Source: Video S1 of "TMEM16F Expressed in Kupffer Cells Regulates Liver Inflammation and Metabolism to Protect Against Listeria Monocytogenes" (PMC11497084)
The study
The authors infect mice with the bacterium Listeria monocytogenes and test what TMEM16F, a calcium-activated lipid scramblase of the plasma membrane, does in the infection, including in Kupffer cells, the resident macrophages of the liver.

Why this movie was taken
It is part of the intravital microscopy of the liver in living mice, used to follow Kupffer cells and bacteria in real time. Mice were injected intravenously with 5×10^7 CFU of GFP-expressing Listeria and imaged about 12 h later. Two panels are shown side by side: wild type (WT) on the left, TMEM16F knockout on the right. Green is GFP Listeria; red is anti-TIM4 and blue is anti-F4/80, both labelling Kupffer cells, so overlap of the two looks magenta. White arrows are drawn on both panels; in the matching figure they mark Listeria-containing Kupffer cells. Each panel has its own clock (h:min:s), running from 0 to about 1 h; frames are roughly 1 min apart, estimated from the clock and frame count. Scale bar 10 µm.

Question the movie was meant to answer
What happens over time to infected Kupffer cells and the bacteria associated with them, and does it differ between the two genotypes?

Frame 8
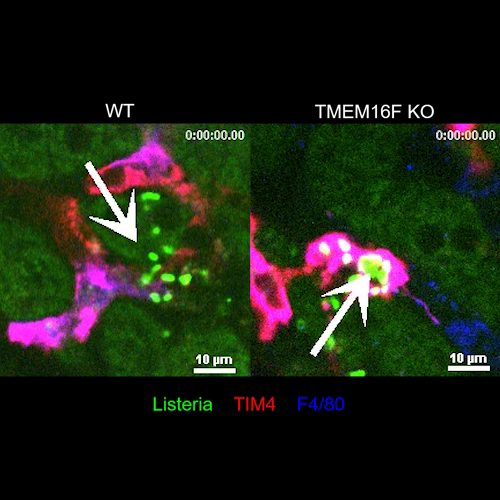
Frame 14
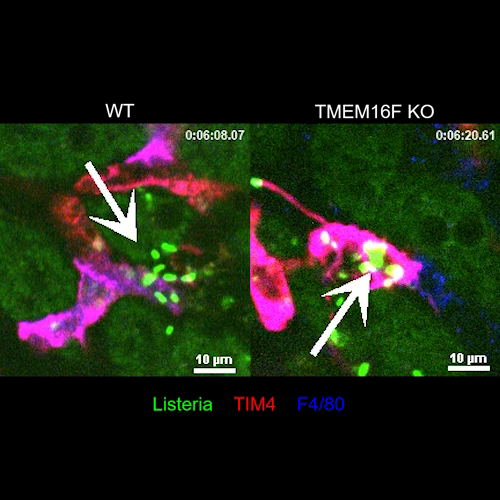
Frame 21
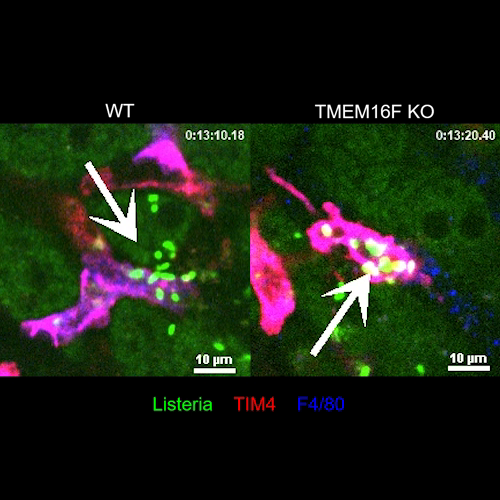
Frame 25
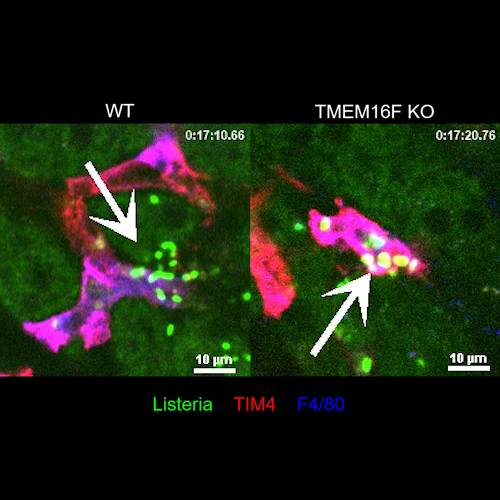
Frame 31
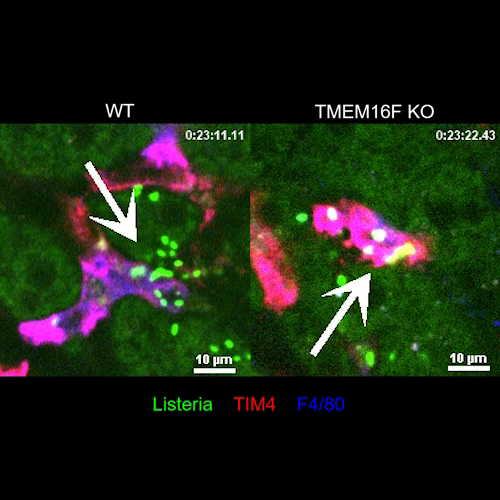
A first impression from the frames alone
A single bacterium leads a nearly 20 µm TIM4-positive tube that then loses its visible base. Seen: no tube at about 3 min. At 5–6 min a rod is at the tip of a thin tube. The tube remains after the rod has left the field. Its base is separated from the cell by 12–13 min, with a new blunt stub beside the gap, and the remnant is gone by about 18 min. Established: Listeria makes actin-driven protrusions for cell-to-cell spread. Inference: this may be spread from a Kupffer cell in living liver, with scission at the cell-side base. Its length, and membrane left behind the bacterium, are unusual enough to ask whether lack of lipid scrambling changes protrusion resolution or recognition by a recipient.

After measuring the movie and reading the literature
Listeria leads long membrane tube from Kupffer cell
In the liver of a living mouse lacking TMEM16F, a single Listeria moved out of one infected Kupffer cell within about three minutes at the tip of a roughly 20 µm membrane tube, which stayed after the bacterium left view and then disappeared while the focus was drifting.

Listeria that reach the cytosol can ride on actin and push the host membrane into a finger with the bacterium at its tip. This is well described in cultured cells. Here one such event, one of one, seems to happen in a Kupffer cell of a living TMEM16F-knockout mouse. The tests that would prove it (actin label, ActA-deficient bacteria, z-stack, recipient marker) are not in these movies, so the mechanism is inferred.

What is seen holds up. In frames 8-11 the upper edge of the infected cell is smooth, with two rods just inside it. At frame 12 one is gone from there and a rod sits outside on a short TIM4-positive stub. It advances 8.2 and then 7.2 µm per roughly one-minute frame and is out of view after frame 14. The tube measures 10.4, 19.4 and then about 20 µm, with lower limits while it meets the panel border. Speed and a rod at the tip make an actin-driven protrusion the best reading, at about 80%.

The ending is less certain. The tube stays after the rod has left view, and its far end moves back into the panel. Its base dims at frame 18, recovers at 19, and from frame 20 is a weak zone beside a new blunt stub, reaching background only at frame 22. The remnant is gone at frame 26. All this time the plane drifts: the background steadily loses its resemblance to frame 8, and a bridge between two Kupffer cells fades over the same minutes and is back at the jump to another plane at frame 45. A gap in one plane is not proof of a cut. The tube is not back at frame 45, which favours a real end, but scission at the base is only about 30% likely.

More evidence against a strong claim: the same cell has a thin thread with no visible bacterium, and the rod's TIM4 signal overlaps that of other rods. No similar event was seen by eye in the wild-type panel or Video S2. One event cannot compare genotypes, and the paper's actA results argue against ActA-driven spread as the cause of the knockout phenotype.

In the passages read the source paper does not mention the tube, and the stills in Figure 7D do not show it. Protrusions of 15-20 µm are published in cultured epithelium, as are donor membrane remnants. What is left as new is the setting: one protrusion leaving a Kupffer cell in vivo, a new case of a known process, without support for a TMEM16F role.

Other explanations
1) Focus or tissue drift explains the base gap and most of the fading, with the tube continuous out of plane (about 40% for the disappearance; near 0% for the outgrowth, where rod and tip advance together). For: steady decorrelation, bridge fading and returning. Against: tube not back at frame 45.

2) Filopodium, tether or flow-drawn membrane with a bacterium stuck to the outside (about 15%). For: a thin TIM4/F4/80 thread with no green rod at the lower right, frames 8 to about 17; the tube crosses a dark, probably blood-filled channel. Against: both steps are slow for blood flow and similar to each other, and a rod inside the cell edge goes missing as the tube starts.

3) Membrane fragmentation of a dying cell, as the paper reports (about 4% for the tube). For: the same cell later fragments. Against: the tube starts with a rod at its tip.

4) Splice, duplicate or display artefact (<1%). Frame-to-frame differences are even through frames 9-44, with one jump at 45, outside the event.

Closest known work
Nearest, opened: PMC6363384 (Ortega 2019), Listeria in cultured MDCK epithelium: protrusions over ten microns are well established, and one pioneer uses a protrusion of about 15-20 µm. Same: rod-carrying protrusion of the same length. Differs: epithelial culture. Left as new: the setting only, one such tube leaving a Kupffer cell in a living liver.

PMC12421892 (opened): donor and recipient membranes during spread in HeLa; protrusion formation to resolution takes ~45-66 min, membrane remnants remain. Same: donor membrane left behind. Differs: culture, recipient visible, slower.

PMC13247217 (opened): protrusion length and elongation speed in HeLa, infection foci in fixed liver; its numbers for length and speed were not in the passages read.

PMC10478088 (opened): live imaging of spread among macrophages in culture; no tubes in passages read.

PMC5958313 (opened): intravital imaging of hepatic Listeria foci, leukocyte behaviour; no protrusions in passages read.

PMC3063765 (not opened, abstract): intravital spleen. Czuczman 2014 (PS on protrusions, TIM4 uptake) could not be opened and is known here only through checks.

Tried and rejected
Splice or duplicate frames during the event: rejected. Return of the tube after the frame-45 jump: not seen at 45; small red signals in frames 60-68 not identified. Repeat in the WT panel and Video S2: none, by eye on sampled frames; no automated tube search was run, so absence is weak. Unusual length as the novel element: rejected. TIM4 coat as proof of envelopment: not firm. Base separation at 12-13 min: not firm; background level only from frame 22.

